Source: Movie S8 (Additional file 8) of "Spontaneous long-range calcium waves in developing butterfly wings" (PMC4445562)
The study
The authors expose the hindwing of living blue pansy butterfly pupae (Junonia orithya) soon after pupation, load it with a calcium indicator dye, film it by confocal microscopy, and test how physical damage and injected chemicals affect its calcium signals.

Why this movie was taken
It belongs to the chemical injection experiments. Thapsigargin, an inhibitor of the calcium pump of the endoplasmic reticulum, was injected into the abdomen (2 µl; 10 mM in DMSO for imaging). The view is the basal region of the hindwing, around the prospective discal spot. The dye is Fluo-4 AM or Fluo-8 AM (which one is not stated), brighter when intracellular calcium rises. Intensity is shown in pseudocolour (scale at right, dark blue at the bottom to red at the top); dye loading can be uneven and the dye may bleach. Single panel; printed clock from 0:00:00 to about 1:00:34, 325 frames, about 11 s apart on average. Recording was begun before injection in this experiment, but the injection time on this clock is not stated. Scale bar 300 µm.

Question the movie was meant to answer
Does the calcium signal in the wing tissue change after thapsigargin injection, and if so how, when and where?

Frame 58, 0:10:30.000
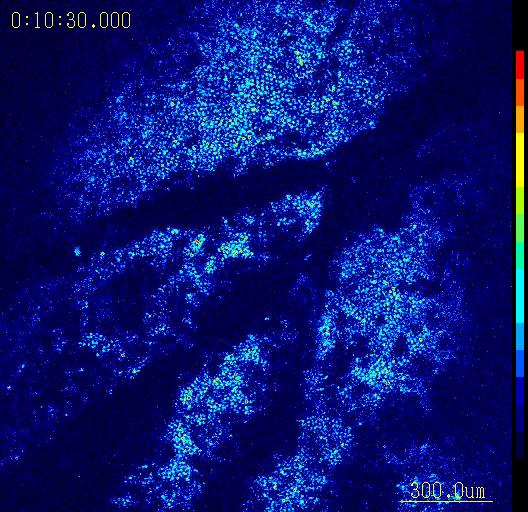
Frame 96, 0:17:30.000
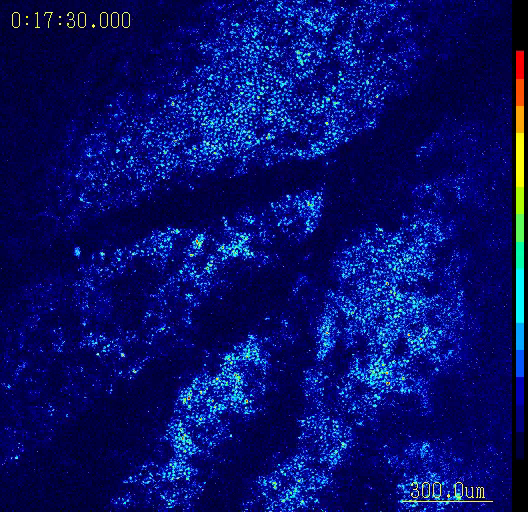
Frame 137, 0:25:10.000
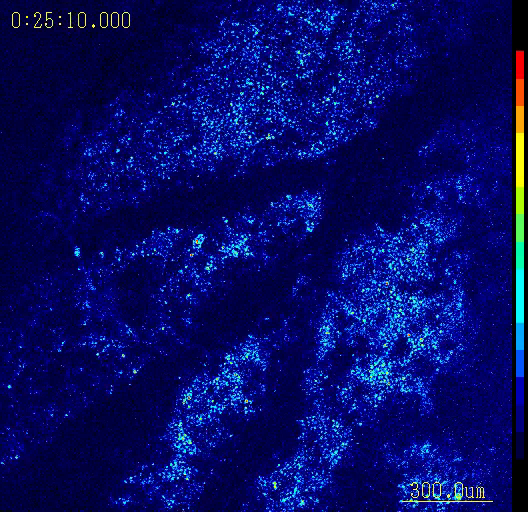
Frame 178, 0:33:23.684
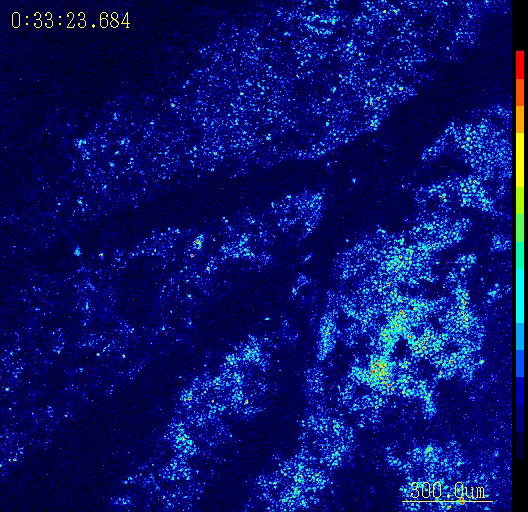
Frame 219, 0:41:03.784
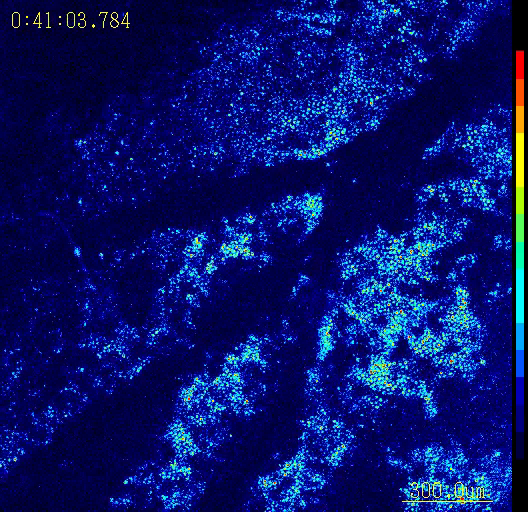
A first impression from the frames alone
Weak pulses about every five minutes are not seen after the lasting rise. Seen (notes): the central field pulses near 7:20, 11:40, 16:30, 21:30 and 26:00, each about a tenth of its signal and without tissue movement. None is seen from the rise to 1:00:33, although pulses of that size should still show. Established: IP3 receptors, SERCA and gap junctions support calcium waves in fly wing discs. Inference: cycles of store release and refill stop once refilling fails. An untreated wing filmed for about as long reportedly keeps its waves. The pulses were already weakening before the break, so run-down is a rival.

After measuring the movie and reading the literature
Thapsigargin silences spontaneous calcium pulses, as published
One patch of this butterfly pupal wing gives weak calcium pulses about every five minutes, and none is detectable after the calcium rise that follows thapsigargin; the source paper itself states and plots this result.

Before thapsigargin, one compact field of this pupal hindwing showed a slow calcium rhythm. Intensity was recovered from the movie's colour bar. The field brightens near 7.4, 11.6, 16.4, 21.6 and 26.4 min, about every five minutes, as a patch confined to that field. From 9 min the tissue is nearly steady and other fields lack the rhythm, so focus and drift are unlikely causes; the first pulse is less secure.

Two of the first reader's details fail. Only two pulses reach about a tenth of the signal: the core falls from 11.5% to 4.7%, the mid part more slowly, the tail without a steady trend. The facing part of the neighbouring field does not pulse in step.

The record breaks between 28:30 and 29:23.7; the paper marks 28:10 as zero for thapsigargin. The field peaks near 36 min, then declines smoothly. Of eight blocks in this field, eight have a pulse above 5% before injection and none has one after 39.5 min. Added synthetic pulses set the limit: 2% pulses are found 89% of the time in the core, but only 60-64% in the mid and tail, where 3% gives 94 and 84%.

The cause cannot be tested here, as no DMSO or washout movie is available. Run-down is the serious rival. The core alone could have faded by about 36 min on a straight line; the mid and tail extrapolate to about 3% at 40-45 min, which would mostly have been seen, but after about 50 min run-down cannot be excluded. One untreated movie also loses some pulsing blocks (76 to 60 of 102), and the other barely changes (97 to 94). Some untreated regions in Fig. 1j fade. The DMSO trace still pulses near 39 and 47 min, though sparsely. I put drug arrest at about 0.8. Failed store refilling is an inference from known pharmacology; the store was not measured.

None of this is new. The abstract says thapsigargin halted the waves. The Results report it in four individuals, with no change under DMSO in three. Figure 5e plots this same field. Thapsigargin coincides with the end of oscillations in fly imaginal discs, and SERCA knockdown abolishes waves in fly wing discs. What remains is a detection limit and run-down numbers for one wing, which leave the published conclusion unchanged.

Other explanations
Run-down, bleaching or light damage as sole cause: about 0.15. For: core half-time about 11 min, straight-line fit reaching zero near 36 min; S2 falls from 76 to 60 pulsing blocks of 102; in Fig. 1j some untreated regions become nearly smooth while others keep oscillating. Against: the mid part (half-time about 19.5 min) extrapolates to 3.4% at 40 and 2.9% at 45 min, and the tail to 3.3 and 3.1%, at sizes found in about 84-97% of trials; fits use only 4-6 pulses. After about 50 min this rival cannot be excluded from this movie. // DMSO or injection: about 0.03; Fig. 5h still pulses near 24, 39 and 47 min, though sparsely. // Early pulses from focus or movement: about 0.02. // Late pulses merely missed: excluded above about 2% in the core and 3-4% in mid and tail; open below that. // Indicator saturation: unlikely, since the field falls below its pre-injection level by the end and stays silent.

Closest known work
PMC4445562 (opened, nearest): same movie, field, claim and mechanism. PMC5317010 (passages read): in cultured fly imaginal discs thapsigargin raised cytosolic calcium and coincided with loss of oscillations, not seen again after medium exchange (n = 3 discs); differs in species, ex vivo preparation and reporter. PMC4980486 (passages read): SERCA knockdown abolishes slow waves in fly wing discs (0 of 7 in vivo); genetic. PMC11856899 (passages read): wounding oscillations in the same butterfly; passages found only cite thapsigargin. Left as new: only a detection limit and pulse run-down numbers for one wing.

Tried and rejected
Five-minute rhythm in the right, upper, wedge and facing-strip fields: not found. Bump at 29.2-29.9 min as a sixth pulse: starts in the first frame after the recording break with steps elsewhere, rejected. Late bumps near 49 and 56 min: shared with other fields (r = 0.68), rejected as local pulses. My first statement that silence holds down to about 2% everywhere: too strong, since the mid and tail alone miss 36-40% of 2% pulses. Three non-central S8 blocks exceed 5% after 44 min; I did not map them individually, and the slow rise still crossing the upper field then is a likely but unchecked source.

